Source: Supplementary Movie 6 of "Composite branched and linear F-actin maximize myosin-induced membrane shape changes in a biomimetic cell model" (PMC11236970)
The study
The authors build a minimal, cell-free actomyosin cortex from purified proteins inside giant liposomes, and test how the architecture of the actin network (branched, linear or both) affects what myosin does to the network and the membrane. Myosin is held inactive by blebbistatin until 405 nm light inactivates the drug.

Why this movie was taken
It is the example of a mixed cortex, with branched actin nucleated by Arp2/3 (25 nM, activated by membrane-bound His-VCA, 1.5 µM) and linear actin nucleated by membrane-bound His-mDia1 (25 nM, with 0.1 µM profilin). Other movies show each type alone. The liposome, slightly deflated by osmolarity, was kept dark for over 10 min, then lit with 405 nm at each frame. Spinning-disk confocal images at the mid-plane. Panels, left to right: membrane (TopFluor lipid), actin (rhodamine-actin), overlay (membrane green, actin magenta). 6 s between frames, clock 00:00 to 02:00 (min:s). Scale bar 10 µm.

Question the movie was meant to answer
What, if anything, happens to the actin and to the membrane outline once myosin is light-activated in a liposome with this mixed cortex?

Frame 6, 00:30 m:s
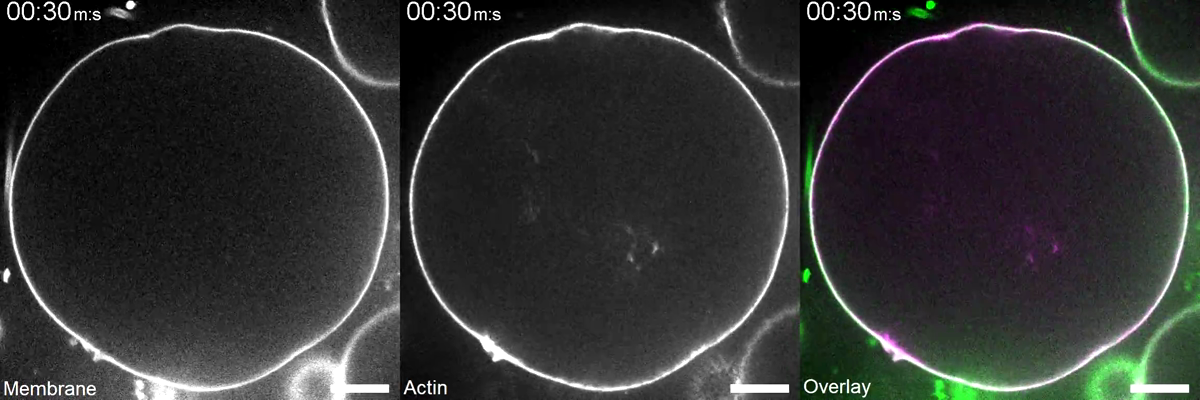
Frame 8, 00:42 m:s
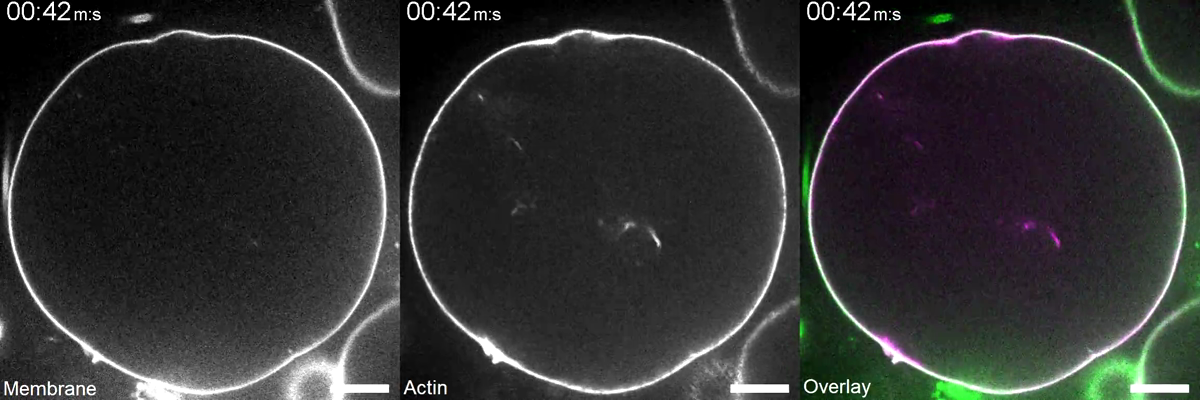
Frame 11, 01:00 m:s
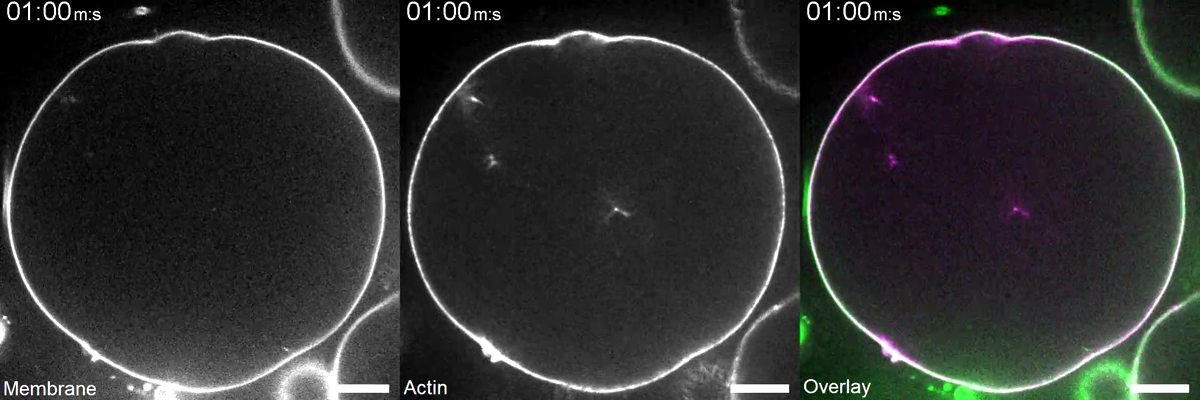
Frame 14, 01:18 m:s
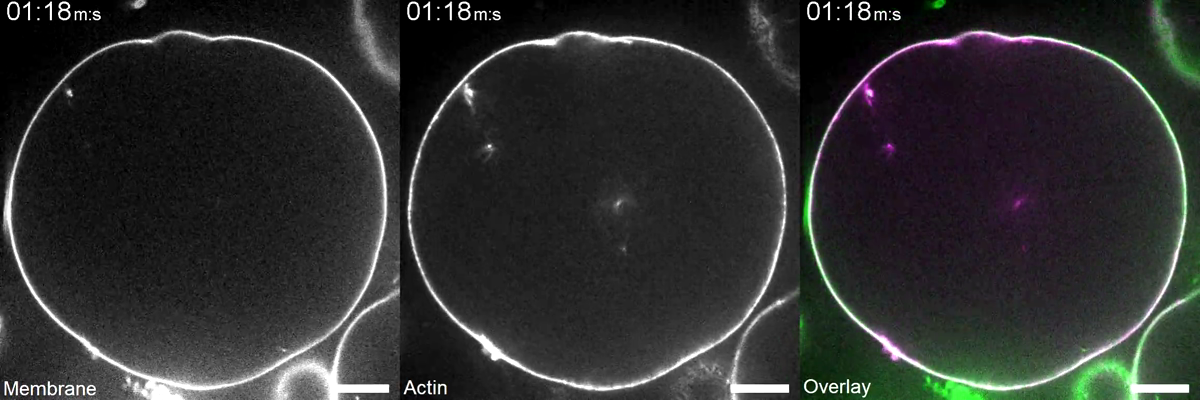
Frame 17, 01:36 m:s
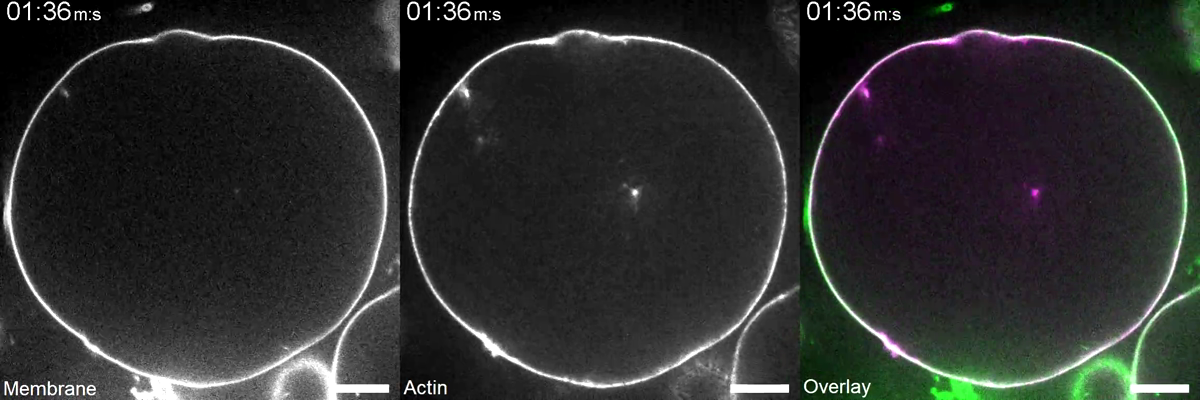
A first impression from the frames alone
The actin-to-lipid ratio becomes polarised and tracks membrane shape. The shell starts nearly even. By about 00:48 the overlay shows high actin relative to lipid at the dents, along the flattened flank and at the clump, while the rounded stretch between bump and flank has much less. The notes measured about 30% gain at the dents and 20-25% loss in that stretch. Inward or flat regions are thus actin-rich and outward-curved ones actin-poor, as expected if cortical actin flows into contracting patches. Actin on the flattened flank also suggests that it is actively contracting and not only pressed by its neighbours. Flow itself is not resolved.

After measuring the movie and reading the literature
Sliding actin piles up at two membrane dents
In this one artificial cell, actin slides along the membrane from both sides into a dented patch and becomes denser there while the neighbouring stretches thin out, but around the whole outline the amount of actin does not follow how curved the membrane is.

When myosin is switched on in this liposome, the top of the shell dents on either side of a small bump. The first reader proposed that the actin-to-lipid ratio becomes polarised around the whole shell and tracks its shape. The local part holds; the global part does not.

Two of two dents gain actin relative to lipid by frame 9 (1.01 to 1.35, 1.23 to 1.60), and the rounded right side loses it (0.84 to 0.76). But the shell does not start even: frame 1 is clipped over 72% (actin) and 60% (lipid) of the contour, its ratios already differ 1.8-fold between sectors, and that pattern predicts frame 9 (r 0.86). The flank flattens without a clear gain, the convex bump crest is not poor, and in this movie the ratio does not correlate with curvature along the contour. Across mixed liposomes, curvature tracking appears in 1 of 3, although low-curvature blocks are richer on median in 3 of 3.

The reader left flow unresolved; it can be measured. Actin features converge on the top patch by 6-7 degrees in 54 s; the patch shortens to 0.76 while its neighbours stretch to 1.06-1.10. Displacement along the contour is large in 3 of 3 mixed liposomes and nearly absent in the branched-only one.

Whether flow supplies the extra actin is less secure. Compression predicts actin gain at p<0.05 in 2 of 3 mixed liposomes, but actin relative to lipid in only 1 of 3, this one (r 0.58, p 0.028). Lipid also rises with compression, so folding or tilt contributes. The immobile branched control passes nominally at frame 6 (p 0.014-0.028) though not at frame 10, so these p values are soft. Timing of curvature against actin is unresolved, and myosin was not imaged.

The linear-only liposome becomes uneven in actin while round, so uneven actin does not require shape change; the paper says the same from its polarity data.

The paper already holds most of this: Fig. 2i marks these sites beside a curvature map, the text blames initial heterogeneity, and Supplementary Figs 3 and 4 measure flow in other liposomes. Its non-polarised speeds, about 1-4 um/min, are near the 3-4 um/min inferred here. Flow-built actin caps with shape change are known in droplets (PMC3996625). What is left is a small addition: two-sided convergence seen in one liposome, a new case of a known kind.

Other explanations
1. CLIPPING, FIXED UNEVENNESS, BLEACHING. For: frame 1 clipped 72%/60%; actin clipping falls to 31% by frame 21 while lipid stays at 55%; frame 1 vs 9 r 0.86. Against: feature motion does not depend on brightness level; dents rise while the median falls. About 85% as the main reason the WHOLE-shell overlay appears to polarise; cannot explain the dents alone.
2. FOLDED OR TILTED MEMBRANE, OR BLEED-THROUGH, at the dents. For: lipid rises at the dents and correlates with compression in all three mixed movies, significantly in some tests. Against: in the wider band actin rises more (652 to 974 and 707 to 1242, vs lipid 651 to 775 and 592 to 752), and away from dents the ratio still follows compression. About 65% as a contributor, 20% as the main cause.
3. CURVATURE RECRUITS OR RETAINS ACTIN. For: low-curvature blocks richer in 3 of 3. Against: contour correlation in 1 of 3; flank flattens without clear gain; convex crest not poor; Movie 4 polarises while round. About 10%.
4. FLANK ACTIVELY CONTRACTING. Against: stretch 1.02, no actin gain, and a neighbour lies against it in the frames. About 10%.
5. NEIGHBOUR LIPID. For: 180-210 deg lipid rises 870 to 1043, lowering the ratio there. Against on the right: lipid stable while actin falls. About 80% for that left arc only.
6. TRACKING OR CENTRING ERROR. Against: arc-length frame, synthetic test, quiet Movie 2 and quiet late frames. About 5% for the motion; the p values are less safe (see branched frame 6).

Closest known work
NEAREST: PMC11236970 (source, opened). Same: this liposome, actin-bright deformation sites, curvature map, and in other liposomes flow along the membrane towards the actin-rich deformed side. Left as new: only the measured two-sided convergence in the S6 liposome, and the local comparison of compression with density.
NEAREST ELSEWHERE: PMC3996625 (opened, passages; Abu Shah and Keren 2014). Same: cortical flow at 1-4 um/min builds an actin cap; deformed droplets have actin strongly peaked along the boundary in the cap. Differs: extract in water-in-oil droplets, one polar cap, no lipid bilayer dents.
PMC7349012 (opened, passages): purified minimal actomyosin cortices in emulsion droplets; contraction into clusters, flow-like motion by PIV, model with local accumulation on contraction. Differs: no membrane-shape comparison in the passages read.
PMC10043271 (opened, passages): liposomes from the same group; actin density and displacement gradients rise with myosin-dependent flow after rupture. Differs: adhered, ruptured.
PMC12139798 (opened, passages): contracting cortex deforms or blebs liposomes; no ratio-curvature map in the passages read.

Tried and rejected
Whole-contour curvature correlation at 10- and 6-deg blocks: null for the ratio in the main movie. Censored Gaussian fit against clipping: raises the dents (1.46, 1.88 at frame 9) but fails at the clump, not relied on. Angle-based flow: could mix in centre drift, replaced by arc length. Lead-lag: both change from about frame 3; 6 s sampling and clipping too coarse. Dipole of cortical actin: no trend (0.056, 0.044, 0.043, 0.056). Claim that compression explains actin gain 'one for one' (slope 1.08-1.16 in the main movie, 0.71 in Movie 7): dropped, because both channels are clipped and lipid rises too. Movie 4 as a flow control: untrackable.

